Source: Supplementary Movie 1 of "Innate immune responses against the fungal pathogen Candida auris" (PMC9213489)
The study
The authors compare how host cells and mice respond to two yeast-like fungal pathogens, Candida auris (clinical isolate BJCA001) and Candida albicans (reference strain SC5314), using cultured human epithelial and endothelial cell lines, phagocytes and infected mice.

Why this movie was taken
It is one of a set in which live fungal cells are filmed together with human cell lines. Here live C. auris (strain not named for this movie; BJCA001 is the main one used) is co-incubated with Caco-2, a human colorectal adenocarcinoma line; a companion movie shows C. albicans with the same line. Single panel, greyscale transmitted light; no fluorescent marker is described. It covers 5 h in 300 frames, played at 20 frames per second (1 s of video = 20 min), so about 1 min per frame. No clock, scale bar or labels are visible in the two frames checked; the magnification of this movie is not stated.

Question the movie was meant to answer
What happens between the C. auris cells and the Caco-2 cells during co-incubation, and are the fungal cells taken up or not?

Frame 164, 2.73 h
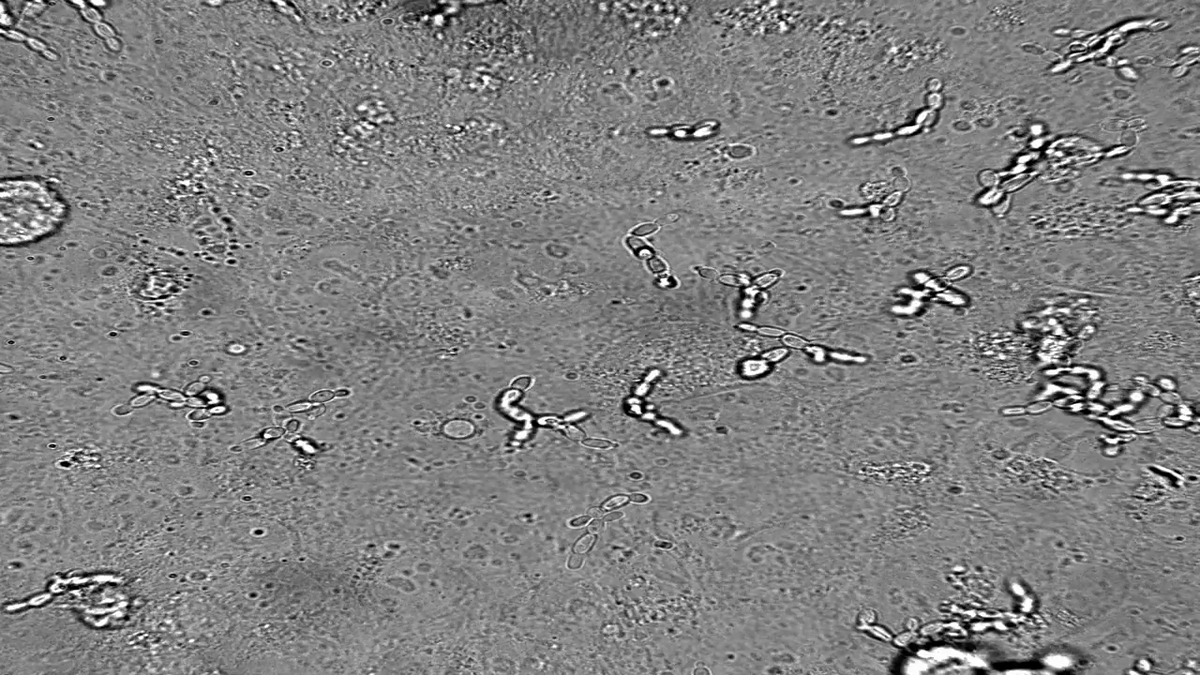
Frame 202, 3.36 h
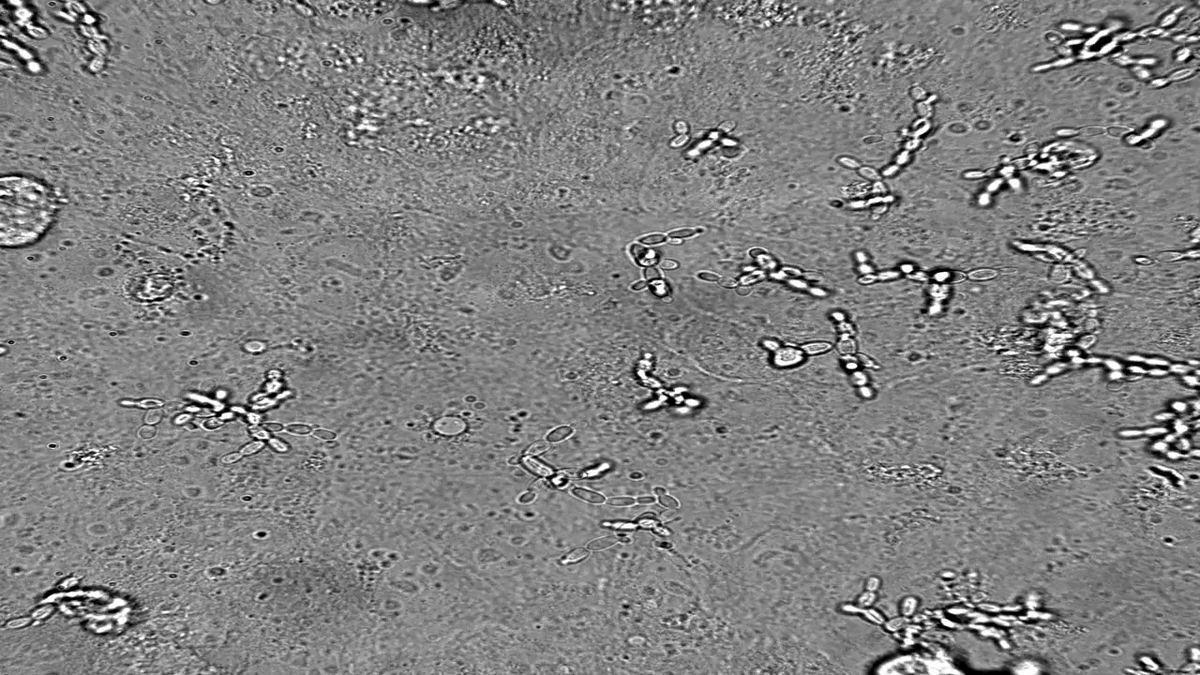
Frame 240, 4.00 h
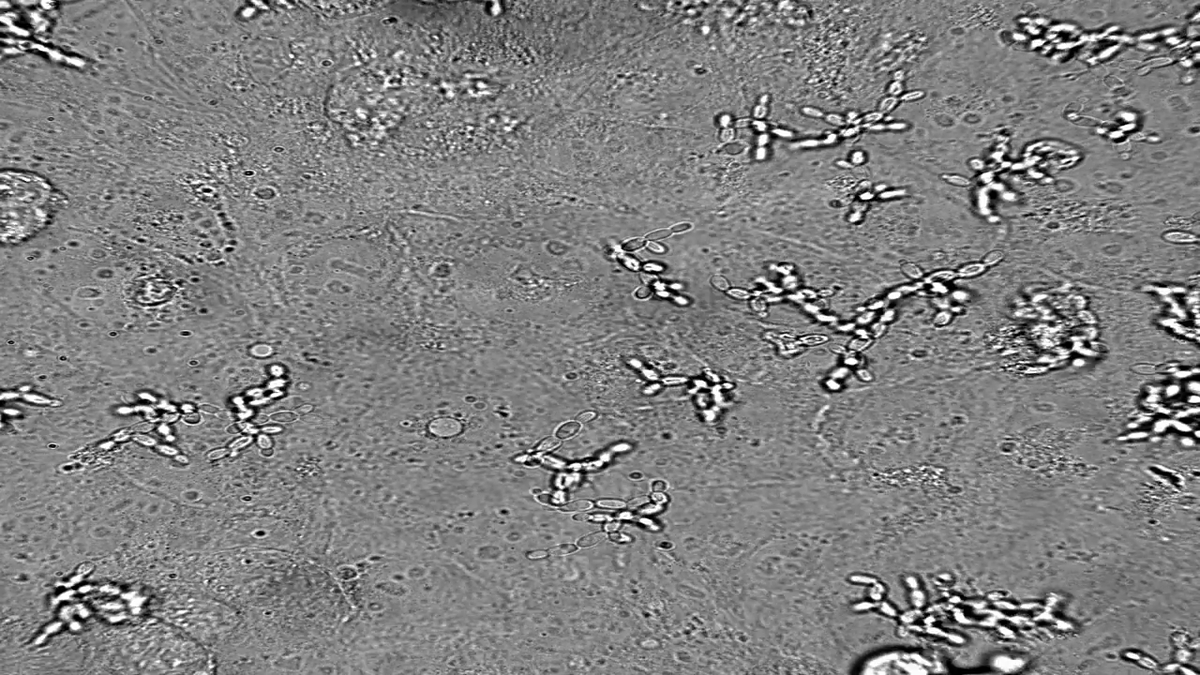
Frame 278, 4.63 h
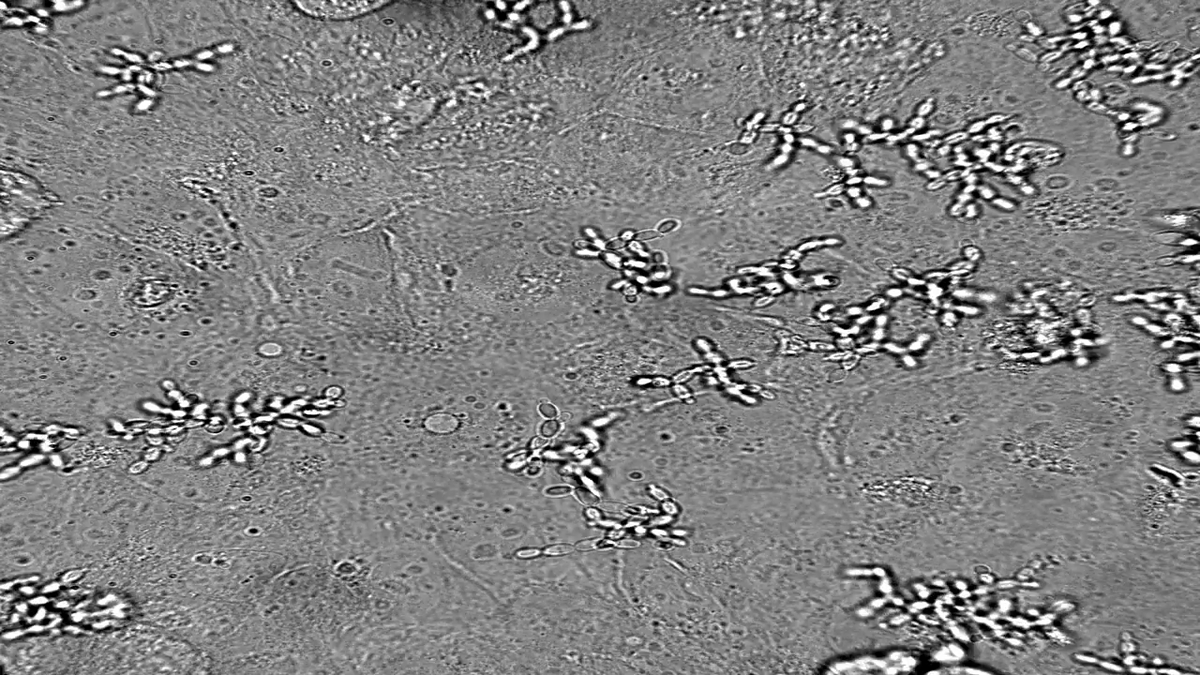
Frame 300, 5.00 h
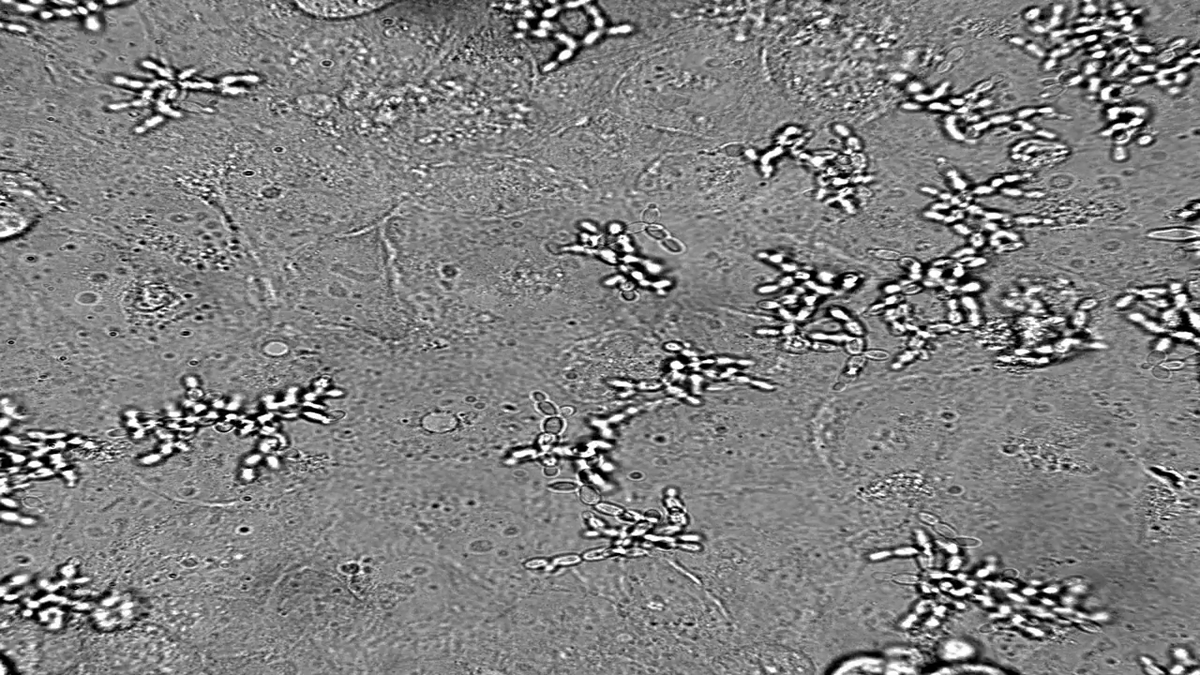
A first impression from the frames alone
Oval bodies stay on or within the large granular Caco-2 cell while chains at its base come and go: the best candidate here for true retention or uptake. Seen: from about 2.3 h a yeast-sized oval lies along the flank of this cell, above its base. Ovals remain there through the breakup of the basal tangle (about 2.78 h), the arrival of another chain (about 3.04 h) and the loss of its outer arm (by 4.00 h). By 3.9-5.0 h the flank carries several ovals that merge optically with the granules. Inference: unlike the rounded granular cell, which released its clump, this cell may hold some yeasts firmly, partly cover them, or contain them. The notes' main evidence against uptake comes from the other cell and does not apply here.

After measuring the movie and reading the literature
Yeasts cling to a granular cell, probably outside
One small chain of Candida auris yeasts stays stuck to one granular human gut-line cell for about four hours while neighbouring chains leave, and because it buds outward and swings once beside nearly still granules, most of it appears to lie outside the cell, although no membrane stain tests this.

No test here can settle whether the founder yeast is partly covered: that needs an inside/outside stain, a membrane label and depth, none of which exists for this cell. What can be tested is whether the flank ovals behave as contained bodies. They do not appear to, on one lineage and one swing event.

The ovals are real and retained. They lie on the granular cell's flank through frames 137-300 while the basal tangle breaks away near frame 167, another chain joins, and the outer arm is lost near frame 240. Their history is longer than first reported: a faint oval travels with the cell's edge at frames 24-27, is yeast-like by about frame 48, and precedes the basal chain, which arrives at 59-63.

They are links of one chain, two at frame 158 and three by 214-224, with an outward bud from about frame 250. Between frames 270 and 271 the chain swings outward. Its inner rim shifts about 11 px; all three ovals match at 10 px or more away, while four of four granule patches move about 1 px, and the kymograph shows the step in the chain.

Several measurements are weaker. Match scores are modest; at 269-272 only two of three ovals repeat the shift; sequential tracking missed the step; and one granule template near the moving base shifted about 5 px, with raised image change in that region. So the granular body is nearly still, not proven rigid. The swing also tests the outer chain only, not the hidden founder end. Afterwards the upper ovals stand clear of the granules. Earlier blending is most simply overlap.

The best reading is firm attachment with growth in place. Three of three enlarged granular bodies in this field hold yeasts, but one sheds its clump by frame 300, another rounded cell in the overview shows none, and a HeLa granular body stays bare; chains skirt one rounded A549 cell. A preference for such cells is therefore not shown, and whether this cell is damaged is unknown.

The source paper reports that C. auris failed to be endocytosed by Caco-2, with an extracellular yeast in Supplementary Fig. 5f, a live snapshot in 5g, and low adhesion in Fig. 2b. This movie agrees. Adhesion of C. auris to HeLa monolayers is published, and Caco-2 uptake of C. albicans is tied mainly to hyphae. What remains new is one time-resolved example of long retention on a granular cell: ordinary adhesion, of modest interest.

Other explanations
1. Partial cupping, or a founder lodged under the granular cell with daughters outside; about 14%. For: at frames 24-39 the oval appears from the cell's edge with one end hidden, and the lineage outlasts events that removed other chains. Against: no host membrane is visible around any oval, and the outer chain swings. Not excluded.
2. Full uptake of the flank ovals; about 2%. For: optical blending for parts of 3.9-4.5 h. Against: swing, outward bud, sharp late outline.
3. Host blebs rather than yeasts; about 1% for the later ovals, less certain for the faint oval at frames 24-45. Against: joints, budding, size like free chains.
4. A chain merely overlying the cell in projection; about 1%. Against: more than 4 h of co-travel while neighbours leave.

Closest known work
PMC9213489 (opened; text, Fig. 2, supplements) is the nearest: same movie, reporting low adhesion and no endocytosis. Left as new: only a time-resolved single example of one lineage held on a granular cell for about 4 h while other chains leave.
PMC8407381 (opened, passages): C. auris adheres to HeLa monolayers, more after treatment with its extracellular vesicles; same kind of event, different line, 1 h endpoint, no live retention.
PMC4775037 (opened, passages): C. albicans invades Caco-2 mainly as hyphae, with endocytosis when tight junctions are altered; same host line, different species and form.
PMC10035925 and PMC10984083 (abstracts in search results only, not opened): C. auris adhesins and aggregation.
Searches for C. auris on dead or damaged epithelium, or uptake by non-phagocytic cells, gave no direct match; these match titles and abstracts only.

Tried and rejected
Whole-frame drift correction: jumped falsely after the dark shadow. Sequential template tracking: missed the chain's step at frame 271, so rim position, kymograph and rotation-tolerant matching were used; the last agreed for 269-271 (3 of 3 ovals) but only 2 of 3 for 269-272. Box-wise image change: confounded by basal yeasts inside the granule box. Whole-field jump count: 17 of 168 matched patches jumped 8 px or more, with free yeasts and mismatches mixed in, so it gives no significance. Slow shared motion: cannot separate attached from contained. HaCaT crop: too cluttered.

